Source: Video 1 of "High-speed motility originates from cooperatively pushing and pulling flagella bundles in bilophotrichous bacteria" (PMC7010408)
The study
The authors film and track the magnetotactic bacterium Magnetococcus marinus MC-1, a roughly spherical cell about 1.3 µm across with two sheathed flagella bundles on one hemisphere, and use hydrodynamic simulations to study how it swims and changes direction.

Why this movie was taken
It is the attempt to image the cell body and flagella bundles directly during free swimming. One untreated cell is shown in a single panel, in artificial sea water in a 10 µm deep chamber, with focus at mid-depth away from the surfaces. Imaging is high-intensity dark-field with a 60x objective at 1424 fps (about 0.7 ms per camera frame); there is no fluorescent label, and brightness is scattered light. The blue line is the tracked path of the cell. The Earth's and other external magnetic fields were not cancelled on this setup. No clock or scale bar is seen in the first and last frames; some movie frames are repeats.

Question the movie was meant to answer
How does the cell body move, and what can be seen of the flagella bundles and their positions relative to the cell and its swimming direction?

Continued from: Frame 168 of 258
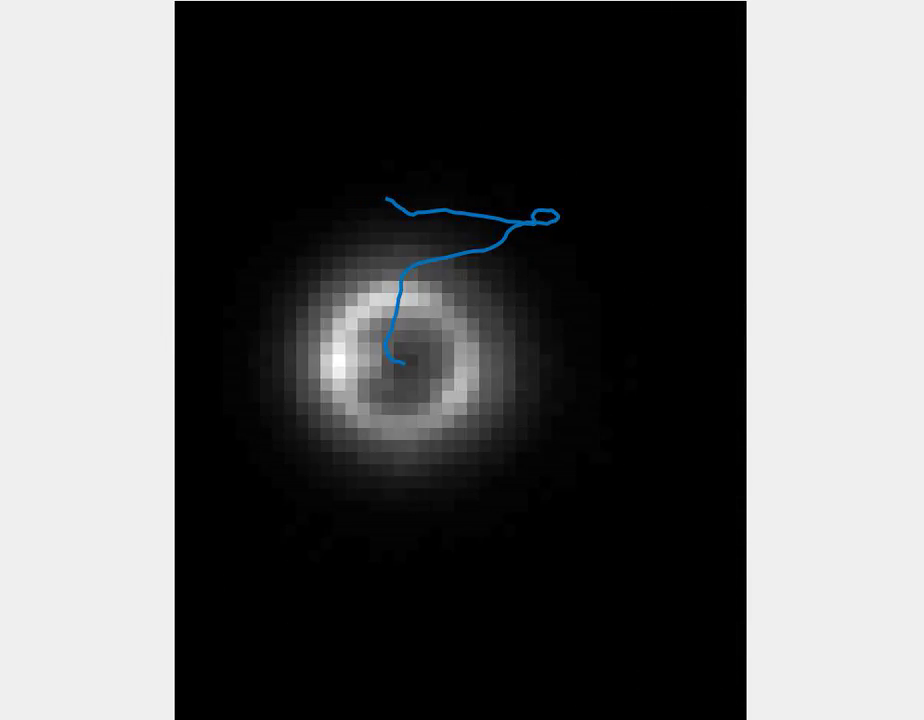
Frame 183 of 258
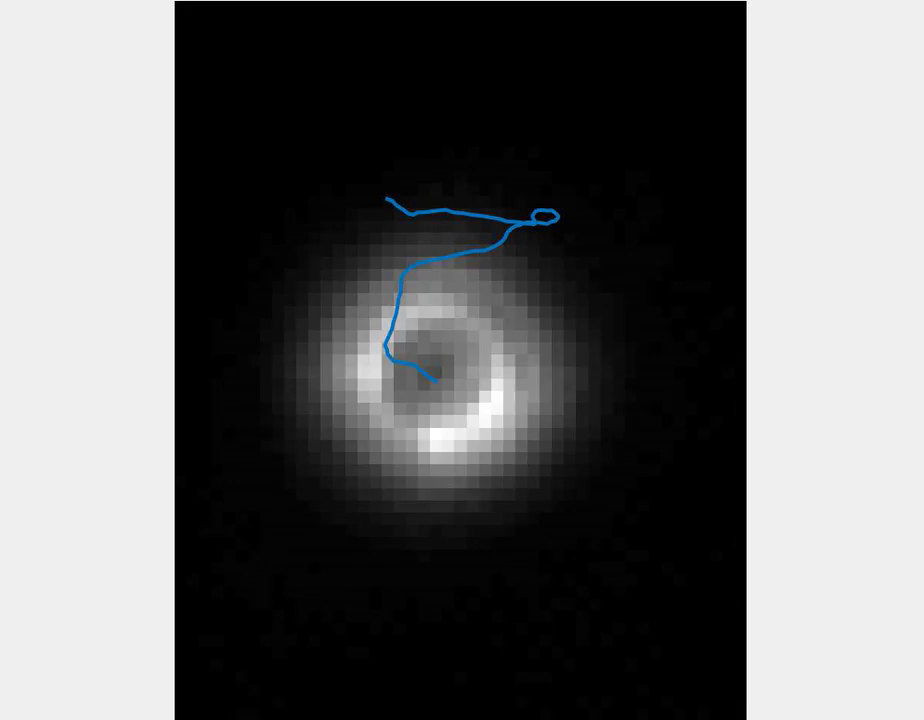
The cell body is probably still rotating, carrying a scatterer across its face from the trailing to the leading side while the cell keeps advancing. Within about 5 ms, a patch appears just inside the intense spot on the trailing rim, moves inward and down, and merges with the lower rim, roughly a quarter turn counterclockwise. It crosses inside the rim rather than along it, as a structure turning about a tilted axis would. This repeats the movie's opening pass, from the same margin, below the centre and on toward the lower leading rim, about 53–54 ms later and with the cell again heading the same way. The trailing spot stays in place before dimming, so two structures may be involved.

The cell's path meanwhile bends clockwise by about 30–40°, opposite to the patch's motion, and the whole outline follows. Body rotation and the slower curving of the path therefore need not share a sense.

Strong scattering now lies on the leading rim, which weakens my reading of the trailing spot as a pushing bundle. The halo grows, as further defocus would make it, but no filament is resolved.

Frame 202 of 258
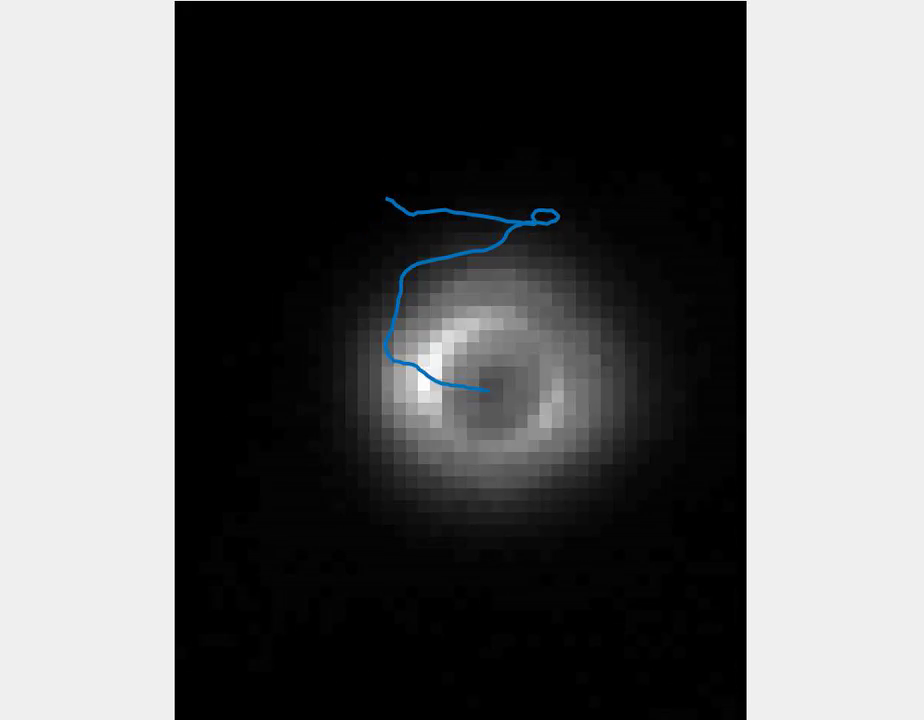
The cell body is probably still rotating, turning the leading-side scatterer out of strong view while another region lights up on the trailing side. The lower leading arc stays strong at first, then drops within about 1 ms as an arc along the upper trailing rim becomes dominant. This repeats the leading-to-trailing handover seen near the start. The trailing arc then holds its place before concentrating lower on the same rim, a short counterclockwise shift. A spot lit up in much the same place about 11 ms ago, close to the spacing of the early recurrence. That supports a body turn of roughly 11–13 ms, although two alternately visible structures would still fit.

Within about 6 ms the cell advances about a third of the ring's diameter, and its path bends counterclockwise by roughly 30°, undoing the last bend. This to-and-fro suits a helical path seen from the side. The course curves gradually while the scattering switches abruptly, so the bright rim does not mark the pushing or pulling bundle; no filament is resolved.

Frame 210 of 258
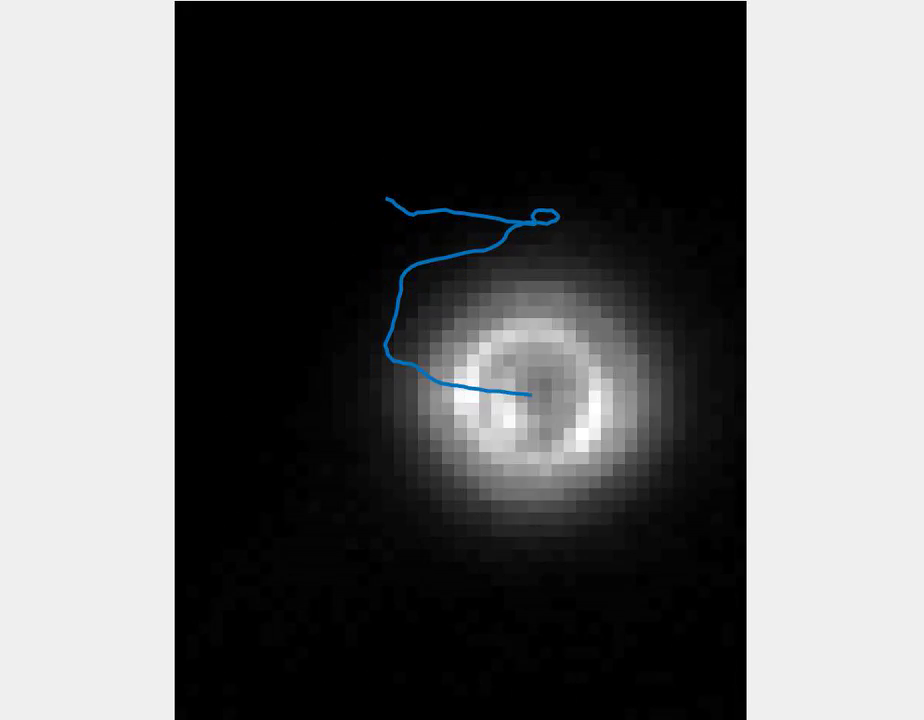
The cell body is probably still rotating, and the trailing scatterer begins another pass over its face. In about 3 ms, the intense spot slides counterclockwise down the trailing rim and broadens. A patch then separates inside it, toward the cell centre, while part of the signal stays on the rim. The previous crossing began with a patch just inside a bright trailing spot about 12–13 ms ago, the same spacing as between the first two passes of the movie. This supports a returning structure and a body turn of that length; the signal left behind again suggests an elongated scatterer or two structures.

Over the last few frames the lower leading rim also brightens until it rivals the trailing one. Two bundles on opposite sides could scatter this way, but these are the two places where the rim has been highlighted for most of the movie, so the lit edge of the body is the simpler reading.

The cell advances a little over a quarter of the ring's diameter on a nearly straight course, so the redistribution has no immediate effect on heading. No filament is resolved.

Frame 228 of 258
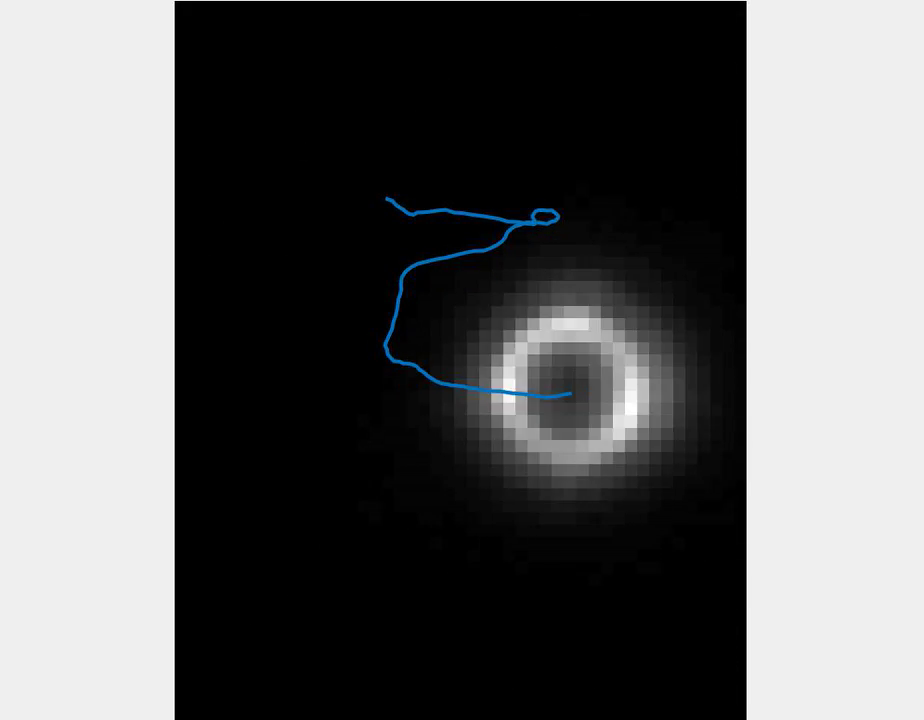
The cell body is probably still rotating: it completes the pass that had just begun, carrying the scatterer across its face to the leading side. Within about 4 ms, the patch inside the trailing rim spreads into a diffuse glow over the centre, shifts to the leading half, and gives way to a bright arc on the upper leading rim. Counting from the trailing rim, this half turn took about 5 ms, which fits a body turn of roughly 10–13 ms. The pass before ended on the lower leading rim and this one on the upper side, just as the first two passes of the movie did about 54 ms earlier. The shift of the rotation axis therefore seems to recur, as slow precession of a rapidly spinning body would make it.

The interior glow and halo then fade together, leaving a dark-centred, more even ring. The outline shrinks as it did after the earlier pass, so a return toward focus is the simplest explanation, though an out-of-focus bundle swinging away could add to it.

The cell advances about a quarter of the ring's diameter in under 6 ms, curving slightly counterclockwise only after the crossing. The scatterer is no longer distinct, and no filament shows which bundle pushes.

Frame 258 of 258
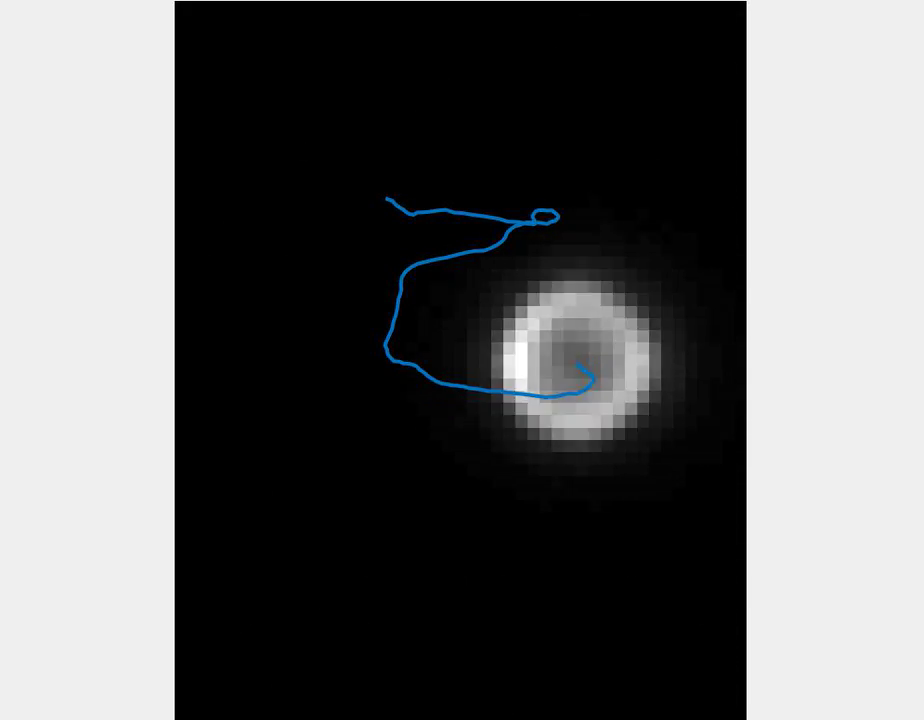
The cell makes another tight turn, probably as body rotation carries its off-axis thrust to a new side. Within about 10 ms, its course swings counterclockwise through roughly 120–140°, most sharply around the middle, and the whole outline follows. Its net advance is small, so part of its motion may now lie along the optical axis, as in a helix viewed obliquely.

As the turn develops, a compact knob appears at the lower margin, then gives way to a broader arc just counterclockwise along the rim. A faint patch next comes away inside that arc and spreads over the face. This is almost the same sequence as at the closed loop about 54 ms earlier, when a knob at the same margin passed onto the face as the cell turned back. The cell has also swung from one side of its path to the other and back in about 55 ms, and its outline has gone out of focus and returned in the same time. Together these suggest one full turn of a helical path, with the body spinning several times within it.

The knob lies behind the new upward heading, as a knob did at an earlier sharp turn, but the bulge that once passed to the leading side argues against a simple rule. The movie supports a rotating body on a roughly helical path, but no filament is resolved, so the bundles' arrangement remains open.

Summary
*Magnetococcus marinus* MC-1 swims by turning two flagella bundles on one hemisphere; at this scale, drag and counter-rotation of the body balance their thrust and torque. Each camera picture is held for two or three movie frames, so the movie has 121 distinct pictures and lasts about 84 ms if these are consecutive. Two rhythms appear. Scatterers repeatedly enter the visible face at a margin and cross it, with successive entries about 9–13 ms apart, so the body probably spins at roughly 80–100 turns per second. More slowly, the side-to-side course, the defocus of the outline and the scattering sequence all recur after about 53–56 ms. The cell heads out defocused, makes a small closed loop and heads back in focus (about 17–30 ms), sidesteps twice (30–45 ms), turns sharply at about 49–55 ms, swims out again defocused, and swings round once more by 84 ms. This looks like about one and a half turns of a helix, driven by off-axis thrust on a spinning body, but so few turns cannot show how regular it is.

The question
The movie answers this partly. The cell body advances along a looping, roughly helical path and spins several times within each turn of it, as the scatterer crossings in frames 1–65 and 168–225 show. A bulge also slides clockwise around the margin in frames 108–138 and probably reappears as the knob in frames 153–157. The companion movie follows these spots, in the same cell, as white spots on the cell surface. The bundles themselves are not resolved: no filament extends from the body, even with the faint light brought up. The knobs and bulge may be bundles or their bases. They lie behind the new heading at two sharp turns, but the bulge passes from the trailing to the leading side. The movie therefore does not show which bundle pushes or pulls. The two steady rim highlights on opposite flanks probably come from the illumination and should not be read as bundles.

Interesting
1. The scattering sequence repeats after about 54 ms: two face crossings ending on different margins, then a knob at the lower margin. The pictures match closely and the defocus cycle has the same length. A spinning body whose axis slowly precesses along a helix would do this. Fairly sure of the recurrence, less of its cause. Test: film many helical turns in three dimensions and compare spin with path phase.

2. A margin knob appears at the lower margin in two turns one cycle apart (about frames 71–73 and 236–238), and another at a sharp turn between them (about frame 155). The recurrence suggests that the body simply turns the structure into profile at a fixed phase, rather than a bundle changing its activity. Moderate confidence. Test: label the flagella fluorescently and align many turns in time.

3. The cell covers about four ring diameters of path but ends under two from its start. If the ring is about 1.3 µm across, projected speed averages roughly 60–90 µm/s, below the average near 200 µm/s reported for MC-1 in water (PMC6190448). Motion in depth, which the defocus cycle implies, hides part of the speed; weakened propulsion could add to it. Uncertain. Test: three-dimensional tracking at different light intensities, with fields cancelled or controlled.

